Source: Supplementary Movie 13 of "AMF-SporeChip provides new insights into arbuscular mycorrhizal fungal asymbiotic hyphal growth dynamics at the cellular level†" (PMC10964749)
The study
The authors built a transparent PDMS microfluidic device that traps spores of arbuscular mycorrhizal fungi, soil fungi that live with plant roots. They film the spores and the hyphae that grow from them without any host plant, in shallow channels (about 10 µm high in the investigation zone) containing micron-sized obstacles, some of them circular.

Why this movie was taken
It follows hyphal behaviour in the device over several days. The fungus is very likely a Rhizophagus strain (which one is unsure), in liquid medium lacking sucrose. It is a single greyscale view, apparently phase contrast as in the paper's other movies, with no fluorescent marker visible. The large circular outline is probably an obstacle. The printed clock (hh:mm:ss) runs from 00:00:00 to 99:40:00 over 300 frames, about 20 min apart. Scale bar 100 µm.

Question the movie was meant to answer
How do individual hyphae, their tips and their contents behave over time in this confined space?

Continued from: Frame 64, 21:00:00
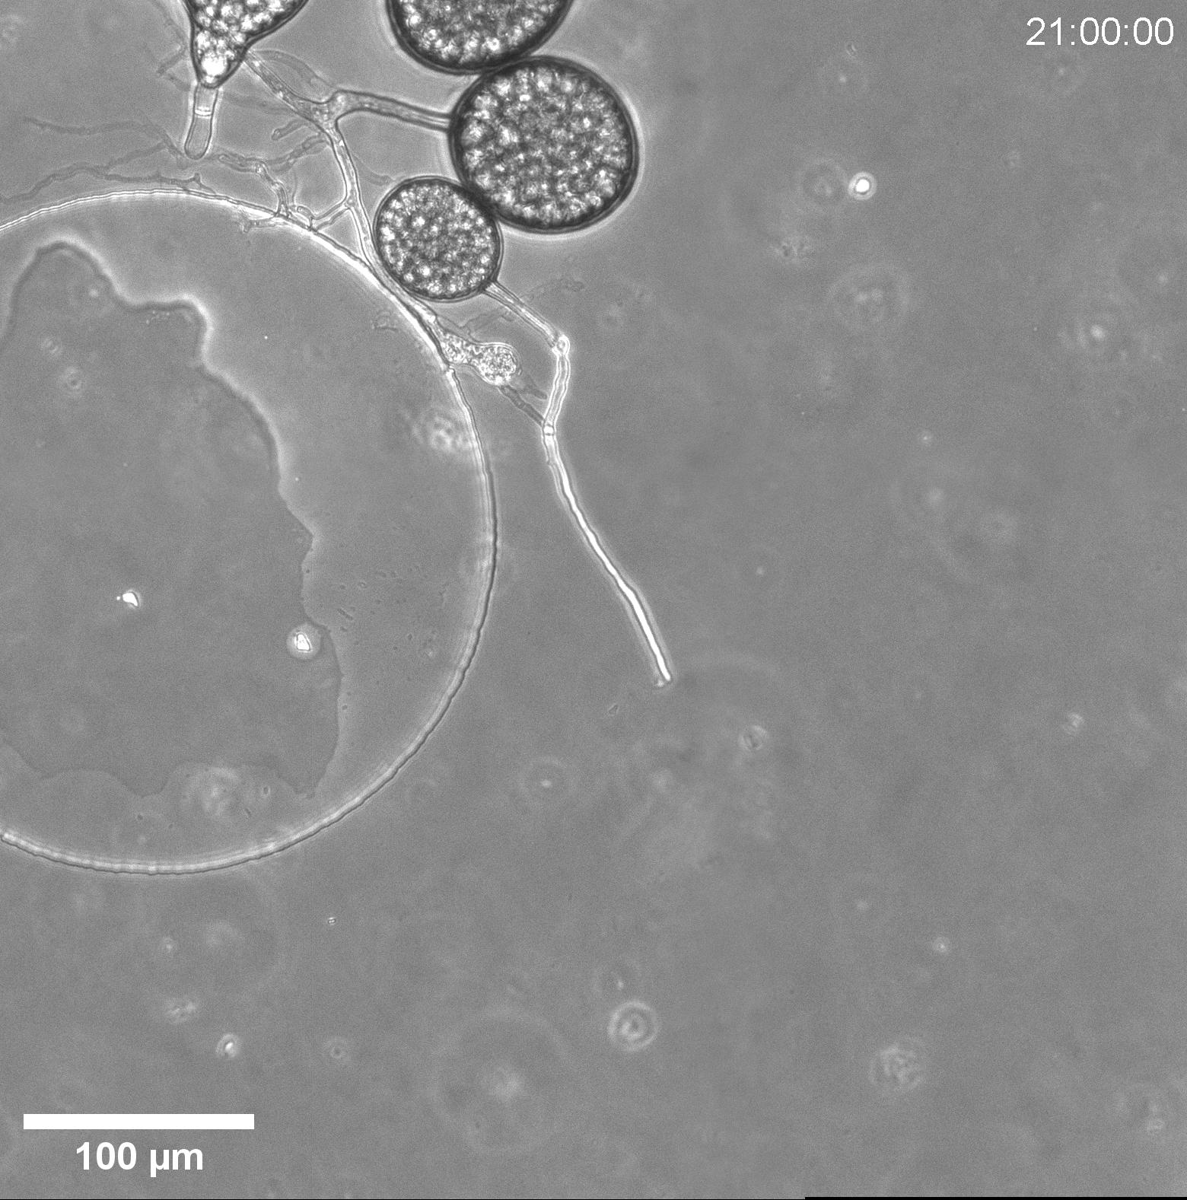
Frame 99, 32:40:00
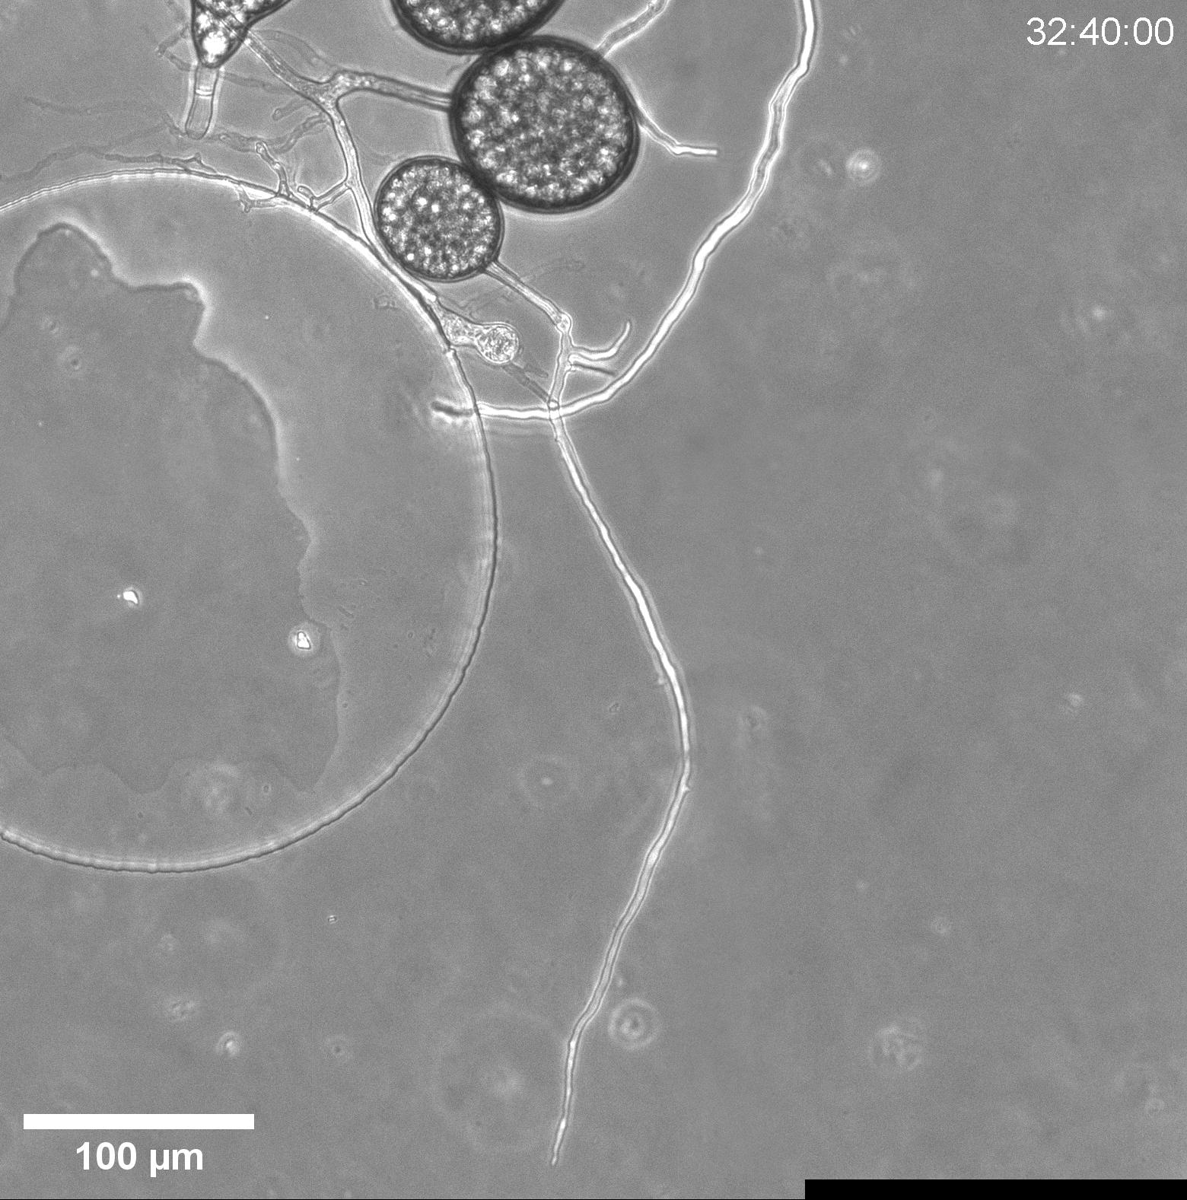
The smaller spore's germ tube shifts from running to branching. Its tip peaked at roughly 0.8 µm per minute, nearly stopped between about 26:00 and 30:20, then crept on at 0.1–0.25 µm per minute, bringing the tube to about 380 µm. During the stall the wall near the old stalk roughened, and by 32:40 it bore short side branches. Vesicle supply has probably been redirected from the apex to these sites, though a spent or stressed tip could also release branching.

A thicker hypha from outside the view advances steadily at 0.5–0.7 µm per minute, crosses the germ tube and passes inside the obstacle's outline, its end blurring. It has probably entered a gap above or below the PDMS. It crosses without pausing, so fusion is not evident; the branches arose as it approached, so signalling between hyphae is possible but unproven.

A thinner hypha reaches the larger spore, and one emerging on its far side, probably its continuation, then stalls. Both spores still look well stocked.

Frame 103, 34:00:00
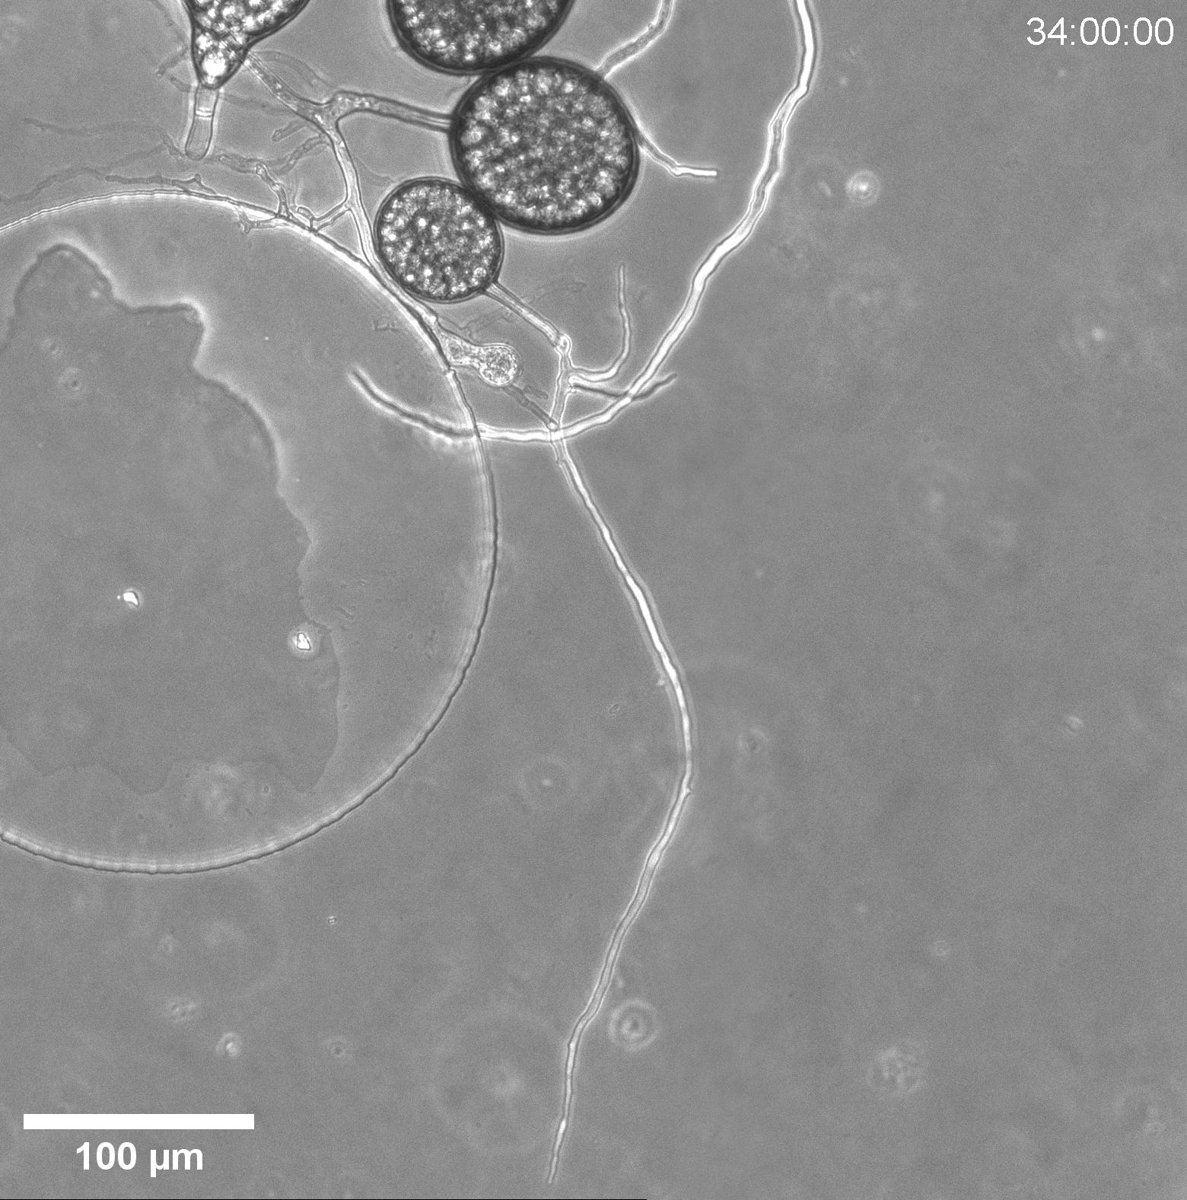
The smaller spore's germ tube has moved most of its growth into two side branches. Each adds about 30 µm in 80 min, roughly 0.35–0.4 µm per minute, while the original apex creeps only about 8 µm. Together the three tips extend at about 0.8 µm per minute, close to the apex's earlier peak, so a similar supply of wall material is probably being shared differently. That weakens the idea of an exhausted tube, although the original tip itself may still be impaired.

One branch turns back toward the spores. The other crosses the thicker hypha and keeps going, apparently at another depth, with no sign of fusion or avoidance.

The thicker hypha advances another 45 µm or so inside the obstacle's outline at about 0.55 µm per minute, curving toward the old mycelium. Sustained growth there supports a passable gap above or below the PDMS. The thin hypha beside the larger spore remains stalled, and both spores keep their size and refractile stores.

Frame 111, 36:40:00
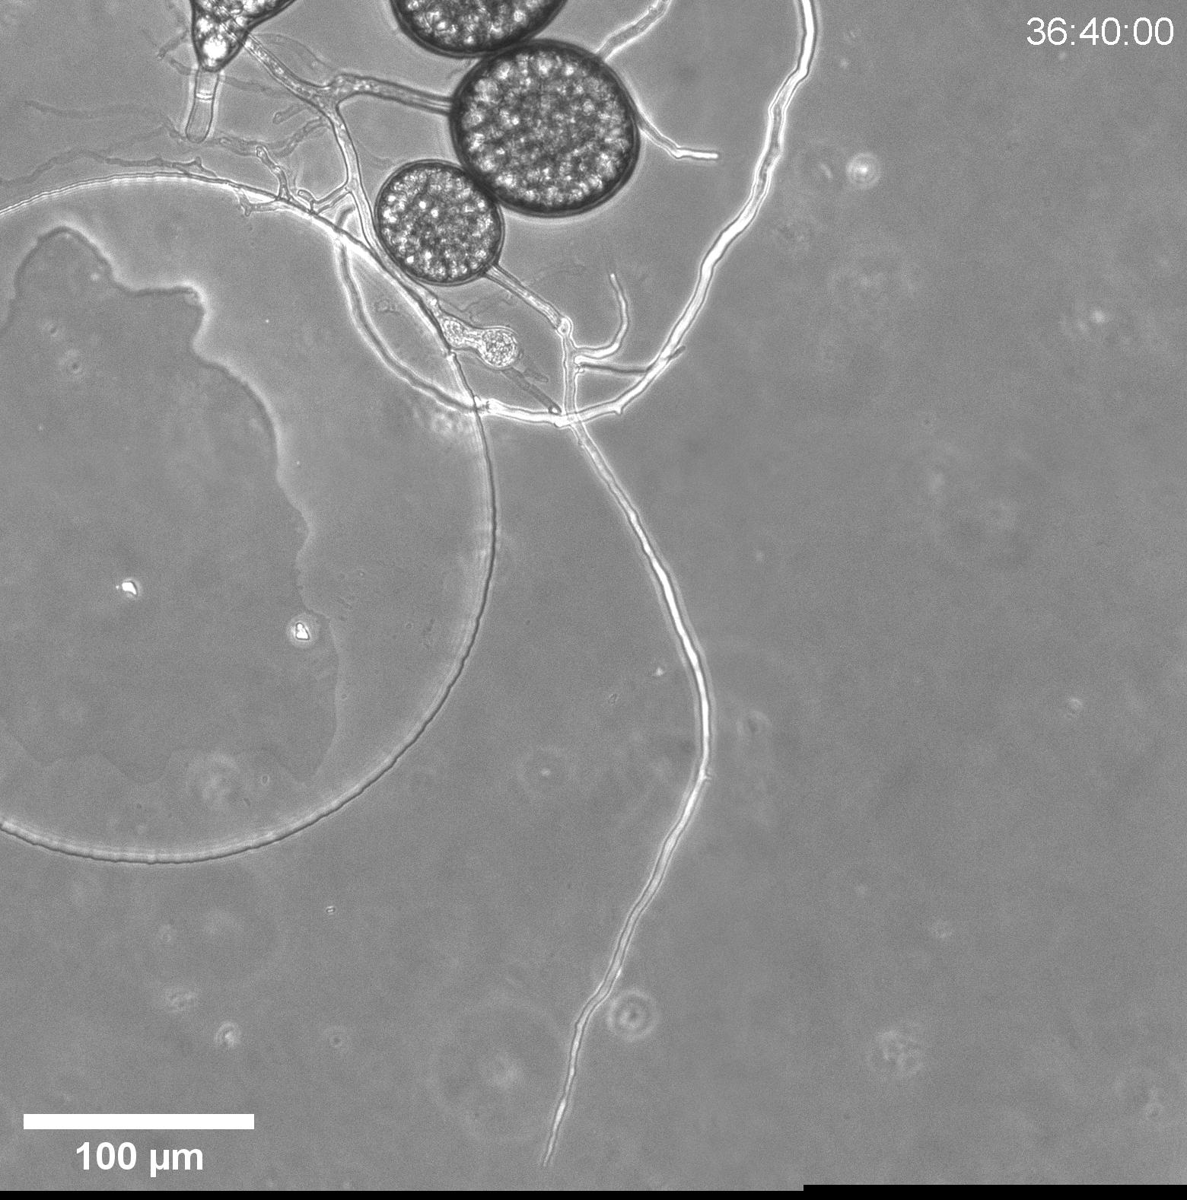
The thicker hypha reaches the obstacle's rim, and growth turns into bending. Its tip advances at about 0.6 µm per minute until 35:20, then meets the rim beside the old mycelium. By 35:40 it shows at or past the edge, with little further visible extension, though the overlap may hide its tip. At that step its curved part swings roughly 10–20 µm toward the spores, and the germ tube it crosses then bows outward about 10 µm, while the spores and old mycelium stay put. Turgor-driven thrust against a confined edge probably bent these loosely anchored hyphae; fluid movement is an alternative.

A gap now separates the germ tube from the old hypha's blunt end, making fusion there unlikely.

The germ tube's apex makes no net advance, and the crossing branch gains little. The spore-facing branch withdraws its cytoplasm: from 35:40 to 36:40 its bright contents draw back about 12 µm and leave a faint, empty outline of the old tip. The withdrawal begins as the hyphae bend, so mechanical disturbance may have triggered it, although stress or limited supply could too. The burst of branch growth was therefore brief, while the spores remain well stocked.

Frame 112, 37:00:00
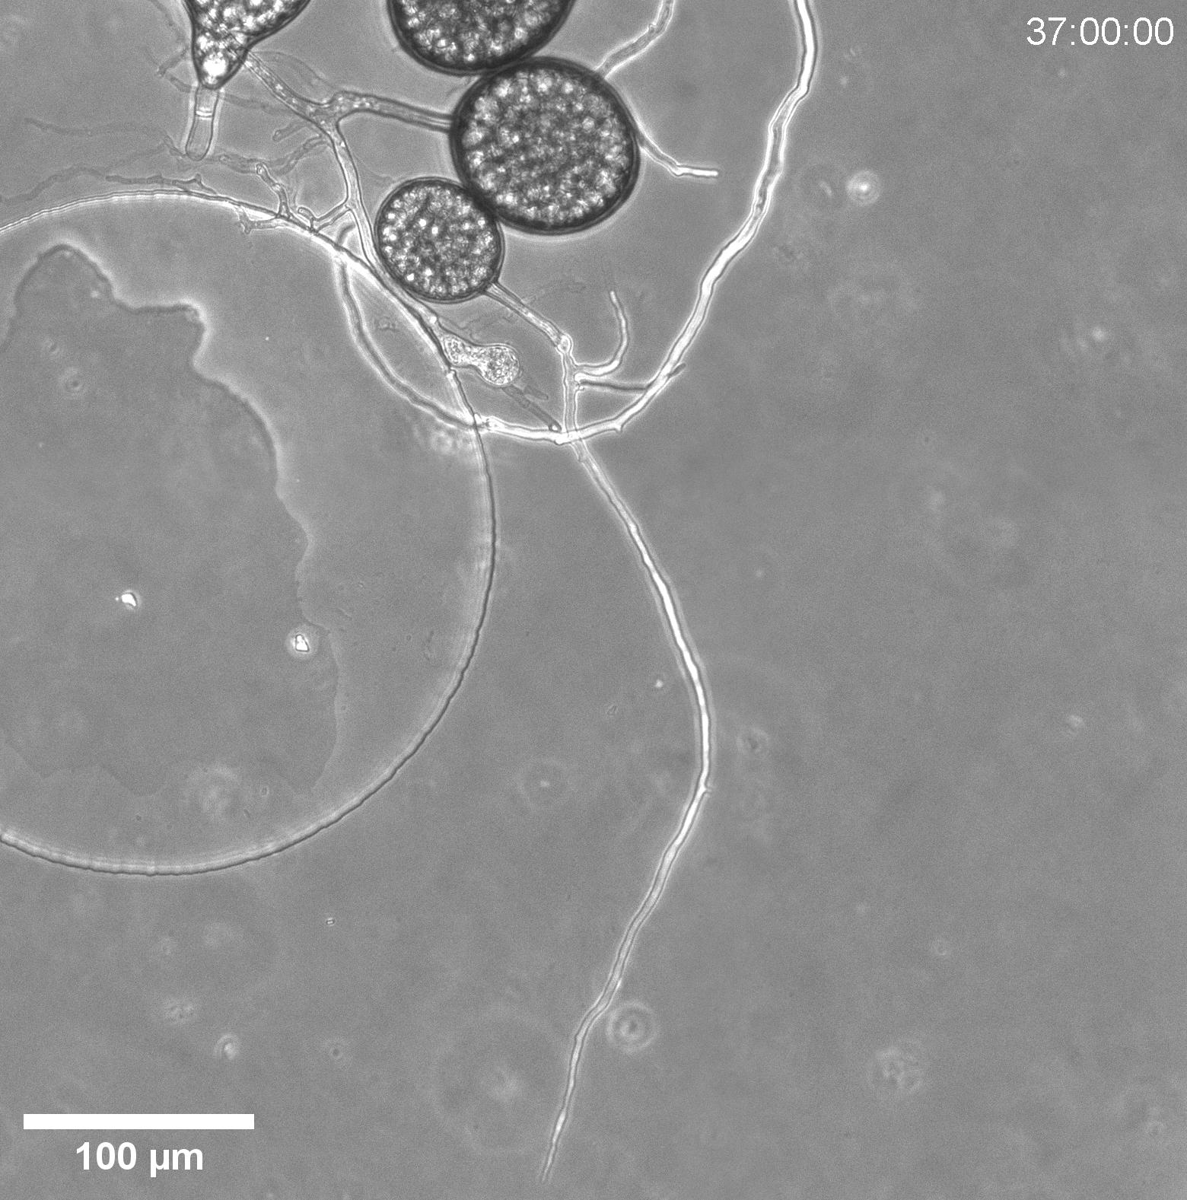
The hyphae pause together. Measured against the spores, because the whole view shifts by several micrometres, the germ tube's apex, both side branches and the stalled thin hypha keep their lengths to within about 1 µm. At earlier speeds, an active tip would have added 7–16 µm in these 20 minutes.

The thicker hypha stays curved against the obstacle's rim, and the germ tube stays bowed. Neither has sprung back, so the rim, friction or remaining turgor probably holds them in place, though one interval cannot separate these from lasting wall deformation. No further bending suggests that thrust is no longer building, although a tip hidden at the rim could still be growing.

The spore-facing branch has not regained its apparent lost length. The spores remain full, so exhausted stores are an unlikely cause; slowed vesicle delivery or stress remains possible. The granular swelling's neck looks fuller, but focus could explain that.

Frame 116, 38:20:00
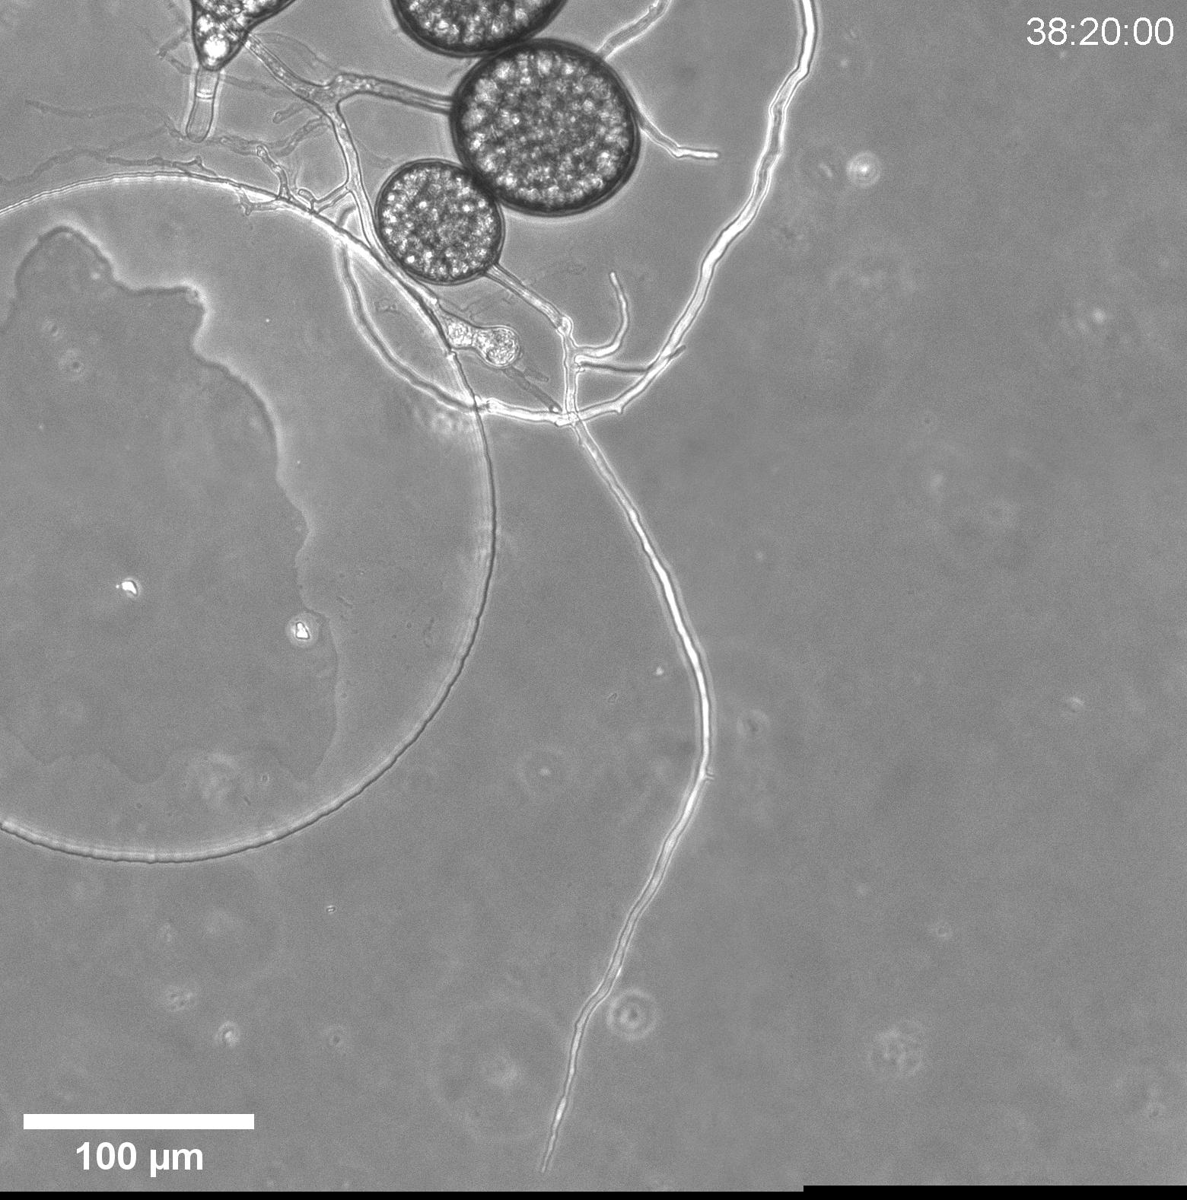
The hyphae stay paused, now for about 100 minutes. The germ tube's apex, both side branches and the stalled thin hypha stay within roughly 1–2 µm relative to nearby structures, whereas growth at their earlier speeds would have added about 30–60 µm. The spore-facing branch's emptied end is still faintly outlined ahead of its contents. So long a halt makes a brief fluctuation in vesicle delivery less likely and a resting or stressed state more likely. The spores remain full, so the stop still looks unlike exhausted stores. The thicker hypha and germ tube also keep their bends, so the deformation is stable, though nothing shows whether turgor or friction holds it.

The granular swelling is the exception. Its contents draw apart inside a flask-shaped wall that does not change, most clearly after 37:40, leaving two granular masses joined by a thinner waist. A resting spore packed with stores should not do this. Protoplasm rounding up inside old mycelium fits, or a separate soft-bodied cell, such as an amoeba, living within the old wall.

